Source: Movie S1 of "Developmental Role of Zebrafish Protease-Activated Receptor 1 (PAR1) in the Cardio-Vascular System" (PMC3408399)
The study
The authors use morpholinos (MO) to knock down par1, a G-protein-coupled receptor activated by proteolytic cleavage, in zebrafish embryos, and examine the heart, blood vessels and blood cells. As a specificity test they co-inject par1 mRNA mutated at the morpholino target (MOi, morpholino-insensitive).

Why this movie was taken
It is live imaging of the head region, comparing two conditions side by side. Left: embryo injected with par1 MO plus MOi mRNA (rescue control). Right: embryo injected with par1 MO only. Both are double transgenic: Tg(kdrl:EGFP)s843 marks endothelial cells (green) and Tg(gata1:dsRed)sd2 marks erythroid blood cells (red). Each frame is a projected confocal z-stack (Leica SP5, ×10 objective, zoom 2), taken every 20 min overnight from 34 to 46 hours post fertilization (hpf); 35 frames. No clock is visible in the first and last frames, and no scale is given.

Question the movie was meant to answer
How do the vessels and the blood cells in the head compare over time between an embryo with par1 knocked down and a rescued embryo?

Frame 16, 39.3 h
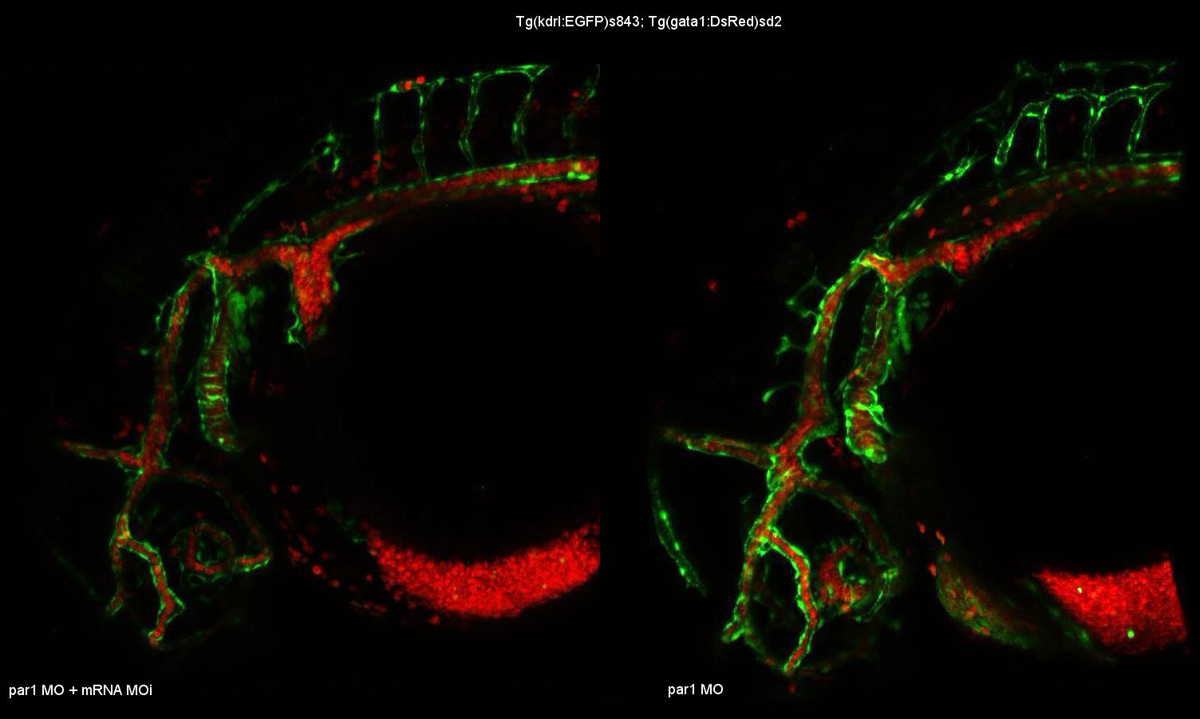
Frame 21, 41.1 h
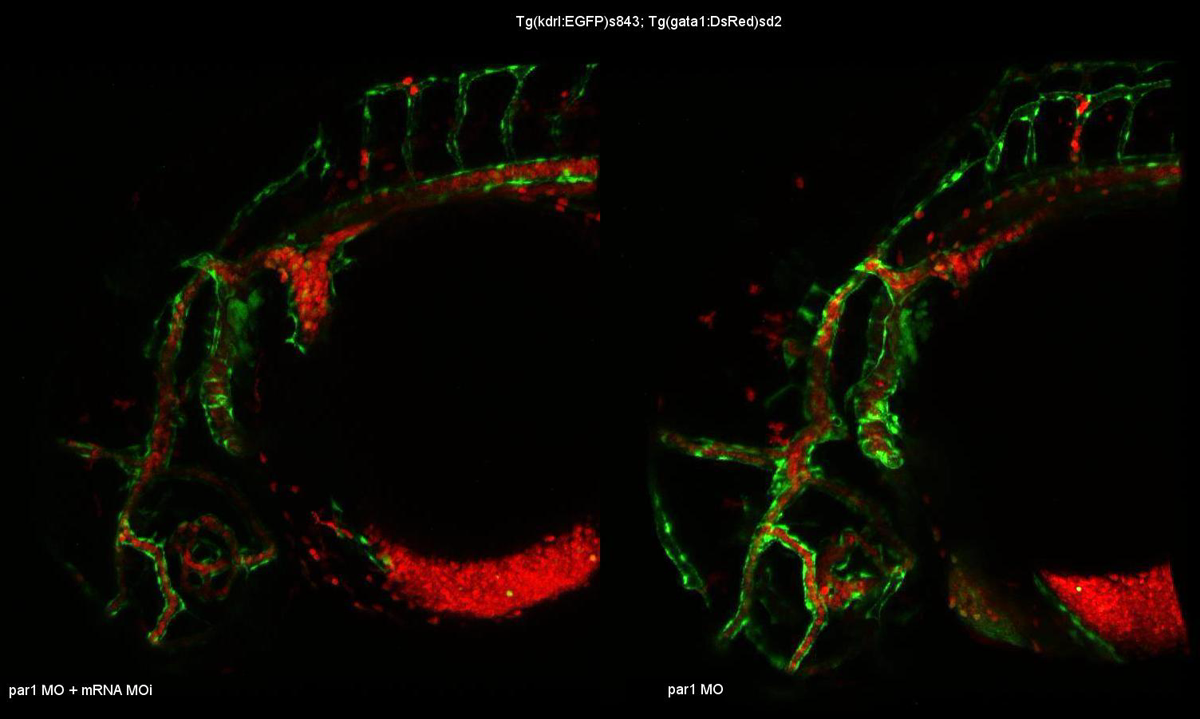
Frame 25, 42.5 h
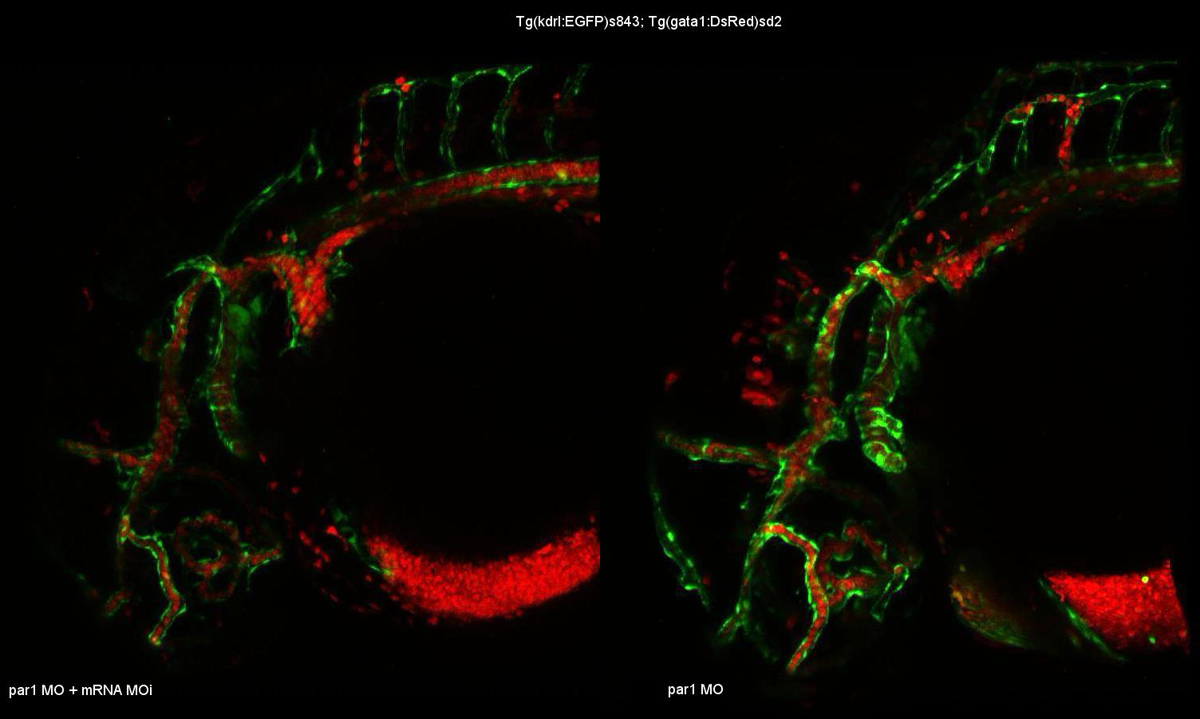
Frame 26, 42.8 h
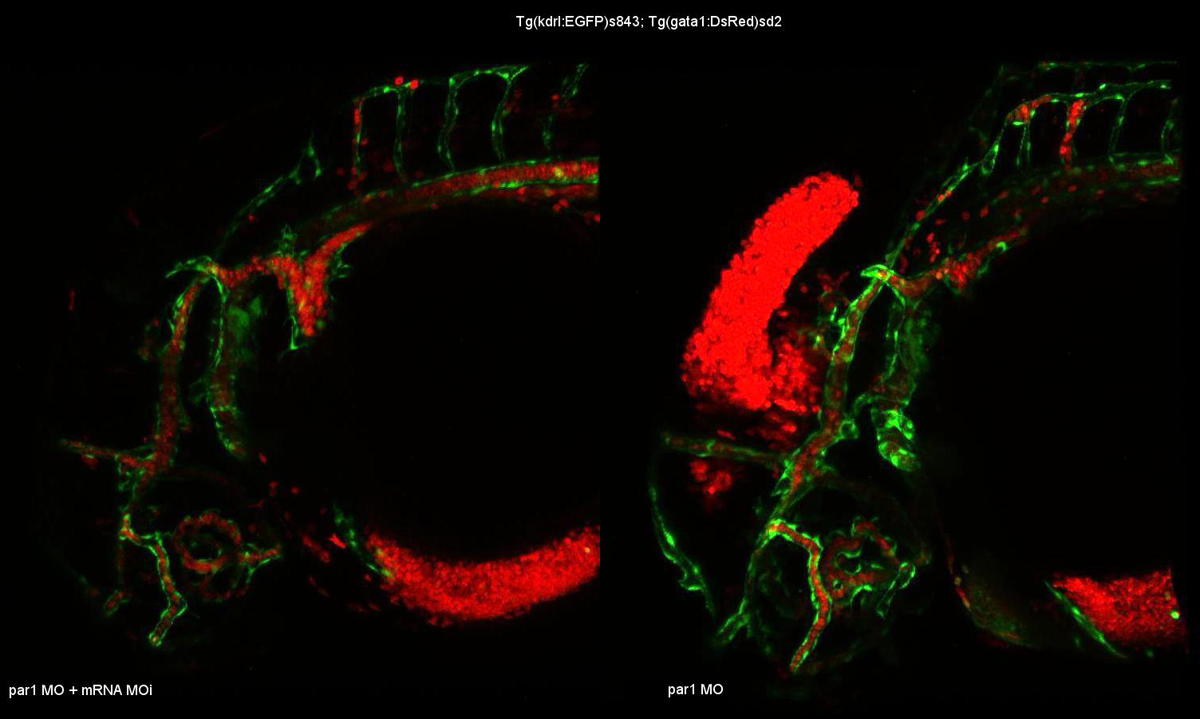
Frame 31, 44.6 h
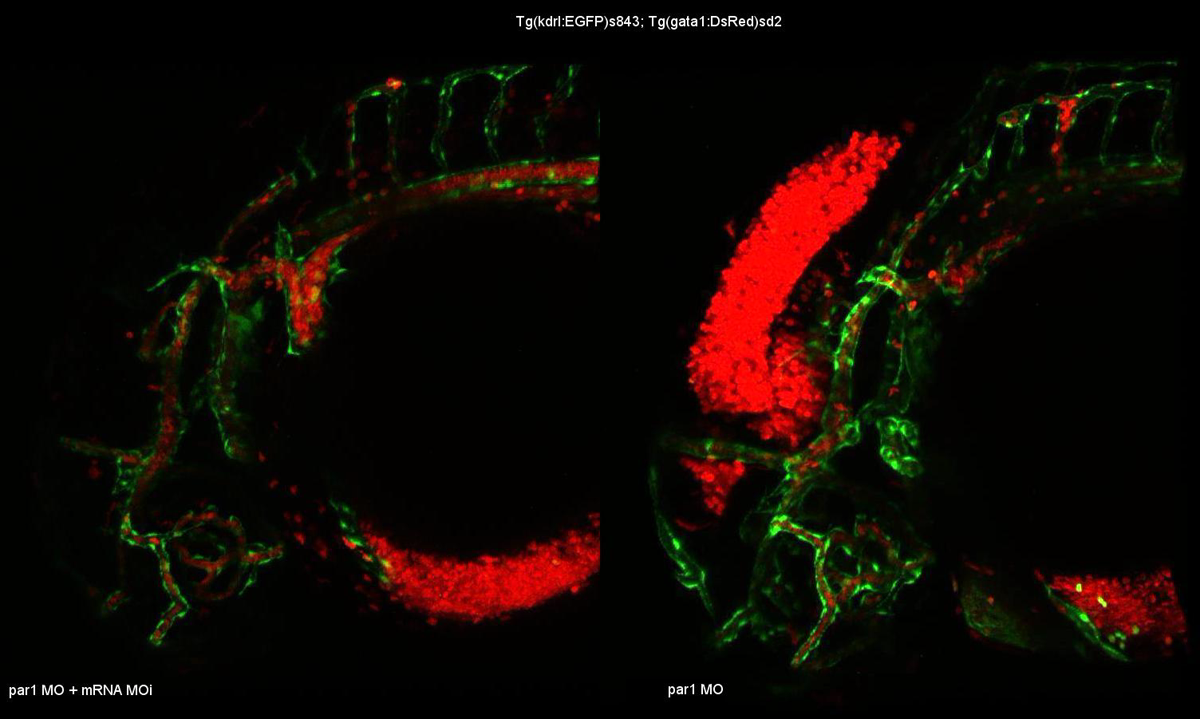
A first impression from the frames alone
Several vessel beds take in blood or shift their cells at about 41 h, as if flow or pressure stepped up before the bleed. Frames: between about 40.4 and 41.4 h a morphant intersegmental vessel gains a column of erythroid cells, a hindbrain sprout swells into a blood-holding pouch, and the long-still EGFP-bright cell in the yolk pool then shifts. The rescued embryo's hindbrain sprout also takes up dsRed at about 41.4 h. Inference: a stage-linked rise in cardiac output, or a shared moment of lumen opening, could load all these vessels together, and the morphant's brain vessels could fail about 100 min later. The bleed would then be a failed load test rather than a purely local event. The 20-min sampling and one embryo per condition leave coincidence possible.

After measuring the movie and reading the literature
Vessels fill one by one before brain bleed
In one par1-knockdown zebrafish embryo three vessels first take in blood between about 40.4 and 41.1 h, but their timing and a comparison with one rescued embryo do not show a shared pressure surge, and the massive bleed first shows 40-60 pixels away from the sprout that swelled.

What could not be tested comes first. Heart rate, velocity and pressure were not recorded at 39-44 h, nothing marks plasma or phagocytes, and there is one embryo per condition. Cause is therefore open throughout.

The first reader saw several vessels take in blood at about 41 h and inferred a step in flow or pressure that the morphant's brain vessels failed 100 minutes later. Most of the events are real. One morphant trunk vessel has its first cells at frame 19 and a column at frame 21. A second dorsal vessel carries smeared red in frames 20-25. One of four hindbrain sprouts becomes a rounded pouch with red at frame 21. The rescued sprout takes in red at frame 22 and is a red loop from frame 30. The yolk cell is no marker, since its neighbours move throughout frames 7-16.

The step itself is not supported. The rescued embryo's trunk vessels received cells from 37-38 h and its dorsal hindbrain branch filled by 44.6 h. A crude aortic proxy stays level in the morphant through frames 15-24, although it changes after the bleed. Of 18 scan tests, 16 do not reach 0.05; the two that do, 0.039 and 0.042, are uncorrected and use dependent or very few events. Against my reading, three morphant beds within 40 minutes is close, and a modest rise in that embryo remains possible.

I first thought the pouch leaked as it swelled. The check narrows this. Of five red objects beside it at frame 21, two are new and lie beyond its green wall. They hardly move, unlike the wandering red cells seen before (3 of 49 steps as small), so they are probably not wandering phagocytes. They could be leaked cells, or cells in a continuation of the sprout too dim to see. The first large red masses at frame 25 lie 40-60 pixels lower, beside a sprout that never visibly filled. The pouch is thus not shown to be the source of the bleed.

The plain reading is vessels opening one by one. The paper already reports CtA haemorrhage from this movie, without timing of filling. Its Fig 1B groups bleeding with cardiac/flow defects, Fig 4 shows nearly empty morphant trunk vessels at 35 hpf, and Fig S3 shows trunk junctions of similar pattern. Beta-pix mutants bleed at the same site and stage, with pressure on fragile vessels already proposed. What is left as new is only the filling order in two embryos.

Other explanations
(1) A step in cardiac output or pressure shared by both embryos: about 8%. For: morphant f19-21 and rescued sprout f22. Against: rescued trunk vessels fill hours earlier, its dorsal branch hours later; level aortic proxy; morphants have slower hearts at 48 hpf. Cannot be excluded without heart data. (2) A rise in flow or haematocrit in the morphant only: about 18%. For: three beds in 40 min, smeared red in the dorsal vessel f20-25, p=0.04 for six frames. Against: that p is uncorrected, from n=4; the three- and four-frame tests give 0.11 and 0.19; level proxy. (3) Focus or mounting change: about 4%. For: lowest sprout dims at f21. Against: smooth drift, sustained filling, sprout shape change. For the red beyond the pouch, separately: leaked cells, cells in a dim continuation of the sprout, or phagocytes; motion argues against wandering cells, the first two are not separated.

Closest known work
Nearest: PMC5374319 (passages read), beta-pix fn40a mutants: cerebral vessels well patterned to about 1.5 dpf, then blood leaks from central arteries in time-lapse (n>5); rising circulation and pressure on fragile vessels is proposed. Same site, stage and load idea; gene differs. PMC7603353 (passages read): blood pressure expands sprout lumens, and Marcksl1-overexpressing cells bleb under flow, lessened when the heart is slowed; like a pouch, but no bleed or par1 in the passages read. PMC6550036 (passages read): dyrk1aa mutants bleed at 52 hpf with CtA defects; heat stress raises bleeding. PMC9251365 (passages read): flow at 2-6 dpf only. Left as new: only the order of filling in one par1 morphant and one rescued embryo.

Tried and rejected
Rejected after the check: 319 px as the first leak (only 2 of 5 objects, 138 px, are new and outside the green pouch), and the pouch as place where the massive bleed starts. A count in an upper box rises to 265 px at f24 against 0-112 before, when the upper sprout hollows; too few events to use. Same-size rescued strip shows 0 px to f21 and at most 21 px up to f25 at the same threshold, rising to 100 px at f33, where it also catches the dim sprout tip and a bright cell, so it is not a clean control. Earlier: a check ROIs for the rescued sprout and dorsal branch drifted (redone); red>70 too strict for the pouch (redone); yolk-cell shift rejected; synchrony between embryos rejected. Values after f25 in the morphant head are overrun by the bleed.

